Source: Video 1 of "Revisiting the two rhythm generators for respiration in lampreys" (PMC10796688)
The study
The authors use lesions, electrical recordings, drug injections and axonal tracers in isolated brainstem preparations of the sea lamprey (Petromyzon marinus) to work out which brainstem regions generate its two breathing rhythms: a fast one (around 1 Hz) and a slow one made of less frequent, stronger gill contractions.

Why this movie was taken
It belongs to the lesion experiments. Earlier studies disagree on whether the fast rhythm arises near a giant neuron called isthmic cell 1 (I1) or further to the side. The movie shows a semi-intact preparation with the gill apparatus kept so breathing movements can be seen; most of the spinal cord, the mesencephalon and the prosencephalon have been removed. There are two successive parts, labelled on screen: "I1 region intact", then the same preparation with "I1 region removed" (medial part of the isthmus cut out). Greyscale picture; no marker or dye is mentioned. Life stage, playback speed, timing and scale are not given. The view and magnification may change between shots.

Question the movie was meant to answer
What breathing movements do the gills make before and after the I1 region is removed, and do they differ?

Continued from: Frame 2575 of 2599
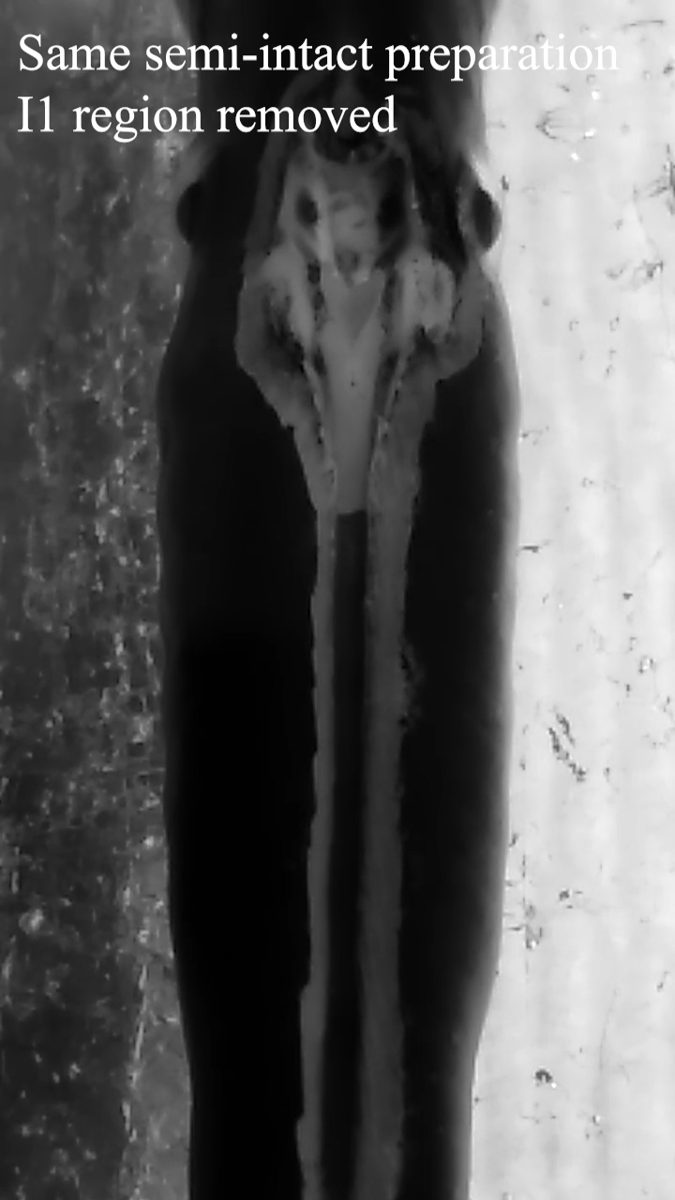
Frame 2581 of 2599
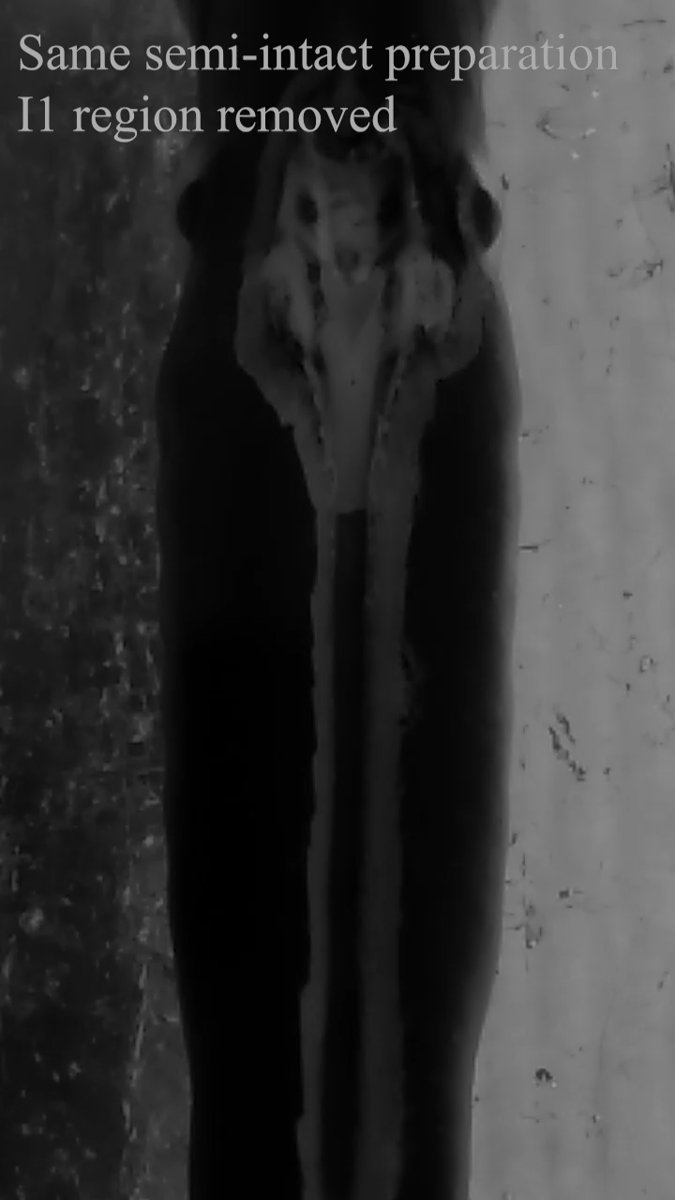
The gills are expanded after the last breath, without the medial isthmus. The branchial walls have recoiled and hold their spacing against the eyes, hindbrain and background marks, and the head and trunk stay straight. These last few frames are fewer than one breathing cycle, so the stillness is the gap between two vagal bursts. The dimming is the closing fade, not a decline in breathing.

The movie therefore closes with fast breathing still running. Both shallow fast breaths and strong slow contractions visibly survive removal of the I1 region. The rhythm is spaced more widely and moves less of the gill region than before, though the cause of that change, and the site of the surviving generator, are not shown.

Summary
The isolated hindbrain generates breathing. In lampreys generally, its rhythm circuits excite branchial, mainly vagal, motoneurons whose muscles compress the gills, and elastic cartilage then re-expands them. Times are frame numbers because playback speed is unknown.

With I1 present, both branchial walls dip inward and recoil every 10–15 frames, narrowing the gill region by about 3% (clear at 496–526 and 631–921). A struggling event labelled slow rhythm interrupts this (561–586): the front flank is held in, the hindbrain is pulled back and the rear body swells. The gills then stay mostly expanded for about 40 frames before fast breaths return.

Close views then show the medial isthmus removed, with the trigeminal motor nuclei and lateral tissue left attached (1057–1501). After the cut, shallow fast breaths are visible from the start of the shot, about every 18 frames (1516–1846), with sparser visible breaths at 1876–2131. Three strong bilateral contractions, narrowing the gills by about 7–9%, follow at 2166, 2181 and 2191–2201, while the head end sways with them. The gills stay expanded for about 100 frames, then fast breaths resume about every 18 frames (2306–2571). Surviving hindbrain circuits therefore drive both rhythms; lateral tissue probably sustains the fast one.

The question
The gills make shallow fast breaths and stronger slow-rhythm contractions both before and after I1 removal, and in the same order: fast breathing, slow event with struggling, pause, fast breathing. Neither rhythm depends on I1. The fast movements can be seen in the gill walls in both parts and agree with the labels.

They do differ in degree. Fast breaths come about every 12 frames before and every 18 after, so about a third slower if both parts play at the same speed. The front gills move by a similar or slightly smaller amount after the cut, but the compression no longer reaches the rear of the gill region. The pause after the slow event is longer (about 100 frames against 40). I sampled every fifth frame, so individual breaths may be missed, peak depths are underestimated, and the fastest spacing, before the lesion, is the least certain. Pose and lighting also changed, and this is one preparation. The struggle before the lesion prevents a fair comparison of slow-contraction strength. Survival fits a lateral generator but does not locate it.

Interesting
1. Fast breathing stops after the strong contractions in both parts, and for longer without I1. Slow-rhythm circuits may inhibit the fast generator, and the weakened generator may recover more slowly; the larger cluster of contractions after the cut could equally explain the longer pause. High confidence in the pause, low in its cause. Test: record vagal activity across many slow events, then block inhibition locally.

2. After the cut, fast breaths are slower and confined to the front gills. The isthmus may supply excitation that sets rate and recruits the rear vagal motoneurons without generating the rhythm; surgical damage or depression is the main alternative. Moderate confidence in the slowing, low to moderate for the rear gills. Test: compare sham cuts and later recovery, recording front and rear gill muscle.

3. The head end swings from side to side in step with the strong contractions, despite removal of the midbrain, forebrain and most of the spinal cord. Slow breathing and struggling may share a hindbrain trigger, or each contraction may move the head mechanically or by sensory feedback. Moderate confidence in the coupling, low in its cause. Test: record gill and head or trunk muscle together, then repeat in an isolated brainstem without movement feedback.

